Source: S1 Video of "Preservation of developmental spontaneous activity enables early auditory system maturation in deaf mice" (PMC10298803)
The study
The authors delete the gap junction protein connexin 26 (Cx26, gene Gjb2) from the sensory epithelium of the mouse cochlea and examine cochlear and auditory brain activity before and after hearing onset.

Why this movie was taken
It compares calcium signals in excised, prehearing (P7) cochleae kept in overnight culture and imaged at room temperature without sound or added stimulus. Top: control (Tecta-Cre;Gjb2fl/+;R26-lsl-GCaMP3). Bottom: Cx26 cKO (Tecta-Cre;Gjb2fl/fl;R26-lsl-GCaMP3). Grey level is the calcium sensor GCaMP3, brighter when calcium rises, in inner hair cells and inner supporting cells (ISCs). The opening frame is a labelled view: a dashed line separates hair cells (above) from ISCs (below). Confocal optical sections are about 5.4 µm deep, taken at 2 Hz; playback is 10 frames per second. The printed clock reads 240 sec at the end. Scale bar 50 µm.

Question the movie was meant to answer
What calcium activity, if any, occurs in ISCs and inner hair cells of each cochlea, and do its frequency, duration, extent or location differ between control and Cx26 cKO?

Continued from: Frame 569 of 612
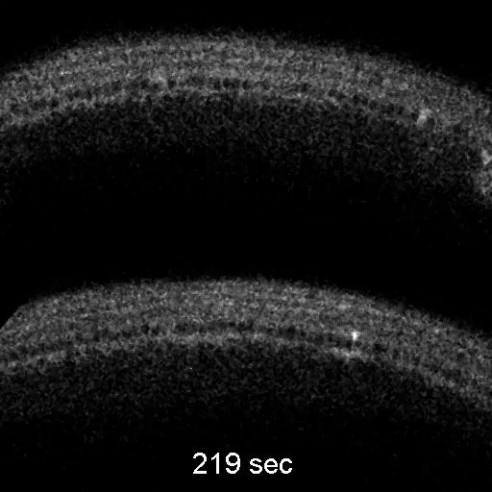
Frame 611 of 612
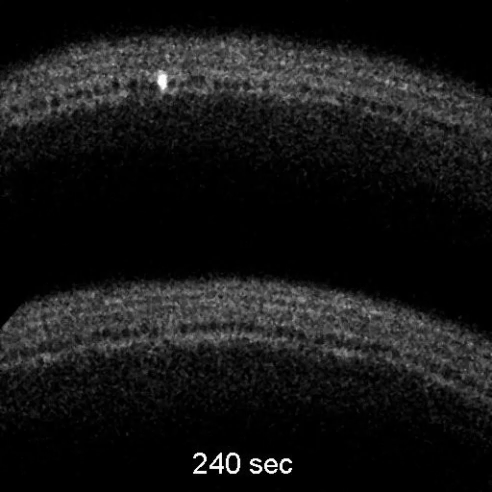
A single cell in the control's hair cell row raises calcium without visible ISC help. After the control's earlier events clear by 223 s, one spot in its row that is always brighter than its neighbours brightens sharply at 237 s and stays near saturation to 240 s, while adjacent ISCs stay dark. The signal fills the level of the row where active IHCs keep a dark nucleus. It could be an IHC firing by itself, which prehearing IHCs can do in other work (PMC5242392), but steady brightness with no dark nucleus also fits a stressed cell or a supporting cell between IHCs.

In the Cx26 cKO, the last IHC profile of its 214–218 s event is gone by 221 s. A border cluster at the edge of view starts by 226 s, saturates by 228 s with small spots farther along the border, then clears by 233 s. One tiny border spot glows at 234–237 s without recruiting neighbours, and the cKO is then at rest to the end.

Across the recording, ISC events start, spread along the border, recruit IHCs and clear in both genotypes, with overlapping size and duration and a similar number of events. Normal Cx26 is therefore not required for this activity, but small differences in rate or extent need counts across many cochleae.

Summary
In the prehearing cochlea, inner supporting cells (ISCs) raise calcium without sound and neighbouring inner hair cells (IHCs) often respond. From other work, ISC-released ATP acts on P2RY1, store calcium opens TMEM16A, and the resulting potassium efflux depolarizes IHCs (PMC7015667); this movie shows only calcium. Both cochleae fire in irregular bursts separated by pauses, from sites that change. Where onset is resolved, border or deeper ISCs usually lead IHCs by about 1–3 s in both genotypes (control 125, 132–134, 144–146, 173–176, 176–179 and 209–210 s; Cx26 cKO 122–123, 150–152, 190–192 and 194–195 s). The order is not universal: some ISC events recruit no clear IHC block (control 25–40 and 200–207 s), the control's 139 s event probably begins in IHCs, and lone IHC profiles flare in both (control 126–128 s; cKO 204–207 s). The control's largest event (43–53 s) recruits about ten IHCs. ISC calcium there declines early and slowly, IHCs fall later but faster, and a thin line along the border fades last. Those ISCs then stay below their resting brightness for about 100 s. In the cKO a recently active site fires again within about 10 s (186–194 s).

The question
The movie answers this partly. Both cochleae generate spontaneous calcium events in ISCs and probable IHCs, so these do not require normal Cx26 (control frames 203–219 and 393; cKO 367–373, 429 and 479–487). Frequency looks similar: with one threshold, about 40 separate calcium rises can be counted in each recording (38 control, 43 cKO), roughly half of them tiny. Most last about 4–10 s in both, with medians near 6–7 s. Location is similar, mostly at the ISC–IHC border and sometimes deeper. Extent overlaps; the single largest event is the control's (frames 203–219), and the control's typical event covers somewhat more area. One cochlea per genotype cannot show whether that small difference is real, and recombination is not shown here.

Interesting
1. A thin scalloped border line advances along the control row at roughly 40 µm/s while the ISC patch edge moves about 6 µm/s (43–46 s), often around IHCs whose capping cytoplasm stays dark; similar lines occur in the cKO. Supporting cells around IHCs may be unusually ATP-sensitive or coupled by other connexins, whereas in living mice a fast spread along the row runs through IHCs (PMC11695946). I am confident of the line, less so of its cells. Faster imaging with a supporting-cell-restricted sensor, plus P2RY1 or gap junction blockers, would test this.

2. After the control's largest event its ISCs drop to less than half their resting brightness and recover over about 100 s, while hair cells there barely change; the same stretch fires strongly again only at 173 s. Smaller dips follow some other events in both genotypes. Calcium pumped below rest or ISC shrinkage could cause it. The dip is clear, the cause open. A volume dye imaged alongside calcium, with and without TMEM16A, would separate these.

3. Some small starts fail to recruit neighbours (cKO 148–152, 165 and 234–237 s; control 65–67 s). Recruitment may need a threshold amount of ATP. The failures are clear, the cause speculative. Graded ATP puffs with an extracellular ATP sensor would test it.

